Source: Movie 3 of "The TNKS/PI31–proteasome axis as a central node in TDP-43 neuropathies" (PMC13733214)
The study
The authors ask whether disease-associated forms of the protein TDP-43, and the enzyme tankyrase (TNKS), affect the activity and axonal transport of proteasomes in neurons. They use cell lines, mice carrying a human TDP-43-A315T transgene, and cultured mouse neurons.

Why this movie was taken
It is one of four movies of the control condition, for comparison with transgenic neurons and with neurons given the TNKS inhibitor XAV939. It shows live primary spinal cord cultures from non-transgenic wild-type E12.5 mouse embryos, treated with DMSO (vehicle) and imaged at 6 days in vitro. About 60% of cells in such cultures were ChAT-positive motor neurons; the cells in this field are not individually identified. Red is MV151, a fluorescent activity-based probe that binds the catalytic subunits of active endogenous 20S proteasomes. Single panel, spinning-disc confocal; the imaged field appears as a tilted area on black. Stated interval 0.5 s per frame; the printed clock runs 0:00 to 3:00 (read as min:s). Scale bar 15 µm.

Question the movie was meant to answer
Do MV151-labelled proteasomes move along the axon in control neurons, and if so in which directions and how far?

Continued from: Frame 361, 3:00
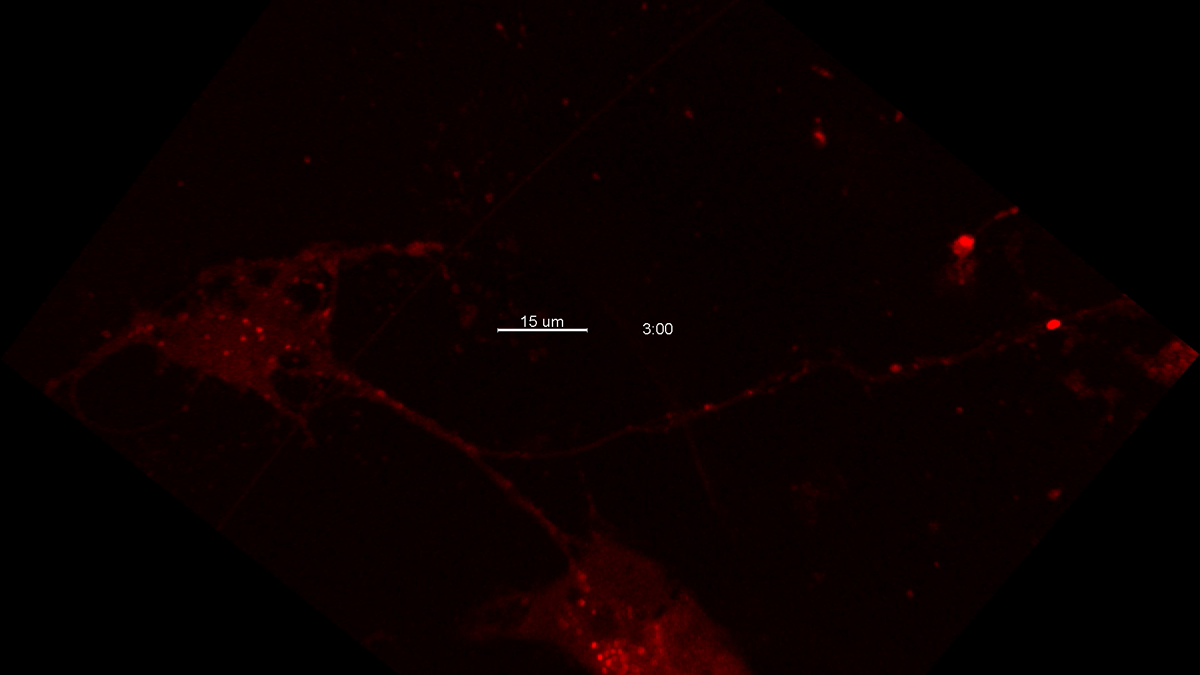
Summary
Neurons need proteolysis far from the cell body, and other work suggests that proteasomes reach neurites by diffusion or slow transport and by motor-driven carriage on microtubules. Probes of this kind bond covalently to active 20S subunits (PMC6710370), so puncta here probably report clusters or labelled organelles, against a diffuse pool whose exchange is invisible.

From 0:00 active proteasomes occupy the cell body, thick neurite and long process. Some stay parked to 3:00, including two bright distal puncta, but many others travel. One runs about 11 µm fork-ward by 0:20 and, after pauses, about 18 µm in all by 1:18. Another moves about 18 µm fork-ward between 0:02 and 0:42. A third leaves the midway cluster, steps fork-ward from 0:26, runs at about 1 µm/s just after 2:00 and is probably the one near the fork at 2:36. Outward travellers are slower: one reaches the cluster at about 1:09, another moves from the cluster to a parking site 11–12 µm beyond it by 2:00 after reversing twice. At 2:23 the cluster itself splits, its members parting in opposite directions. Transport here is bidirectional, interrupted and followed by parking.

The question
Yes for movement, in both directions. Fork-ward displacements reach about 12–18 µm for several puncta and at least 24 µm for one (perhaps 35 µm if its faint final stretch is the same particle), with speeds peaking at about 0.7–1.1 µm/s. Outward displacements are about 4–11 µm, peaking at about 0.3–0.6 µm/s, with pauses and reversals. Compare 0:04 with 0:24 for the distal run, 0:47 with 1:09 for arrival at the cluster, and 2:17 with 2:39 for its splitting. Both visible cell bodies lie on the fork side, and the long process continues the first cell's neurite with only a slight bend, so fork-ward is probably retrograde and outward anterograde. The parent cell and the process's identity as an axon are not proved, and the process may contain more than one neurite. Another vehicle-treated control (Movie 1) likewise shows bidirectional runs. One field cannot give typical distances.

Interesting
1. The midway cluster behaves like a docking site: it releases a particle at 0:26, receives one at about 1:09 and splits at 2:23, about where a very thin neurite crosses the long process. Contact sites or nascent branches may hold proteasomes. Low confidence on the cause: one site, possibly coincidence. Test by mapping dwell sites against synaptic, mitochondrial and microtubule markers across many crossings.

2. The second cell packs many bright puncta together in its cell body, whereas the first has fewer, scattered ones. The difference in appearance is clear, but its meaning is not: cell type, stress, or probe trapped in lysosomes could explain it. Test with ChAT and LAMP1 labelling, and with epoxomicin pretreatment, which should remove activity-dependent signal.

3. The fastest runs go fork-ward, while outward movement is slower and hesitant (compare the runs at 0:04–0:36 and 2:00–2:06 with the outward traveller from 0:25 to 2:00). Different motors, or different carriers such as endolysosomes for the return leg, could explain it. Moderate confidence in the pattern, low in the cause: few particles. Test with organelle markers, dynein or kinesin inhibition, and microtubule polarity markers.

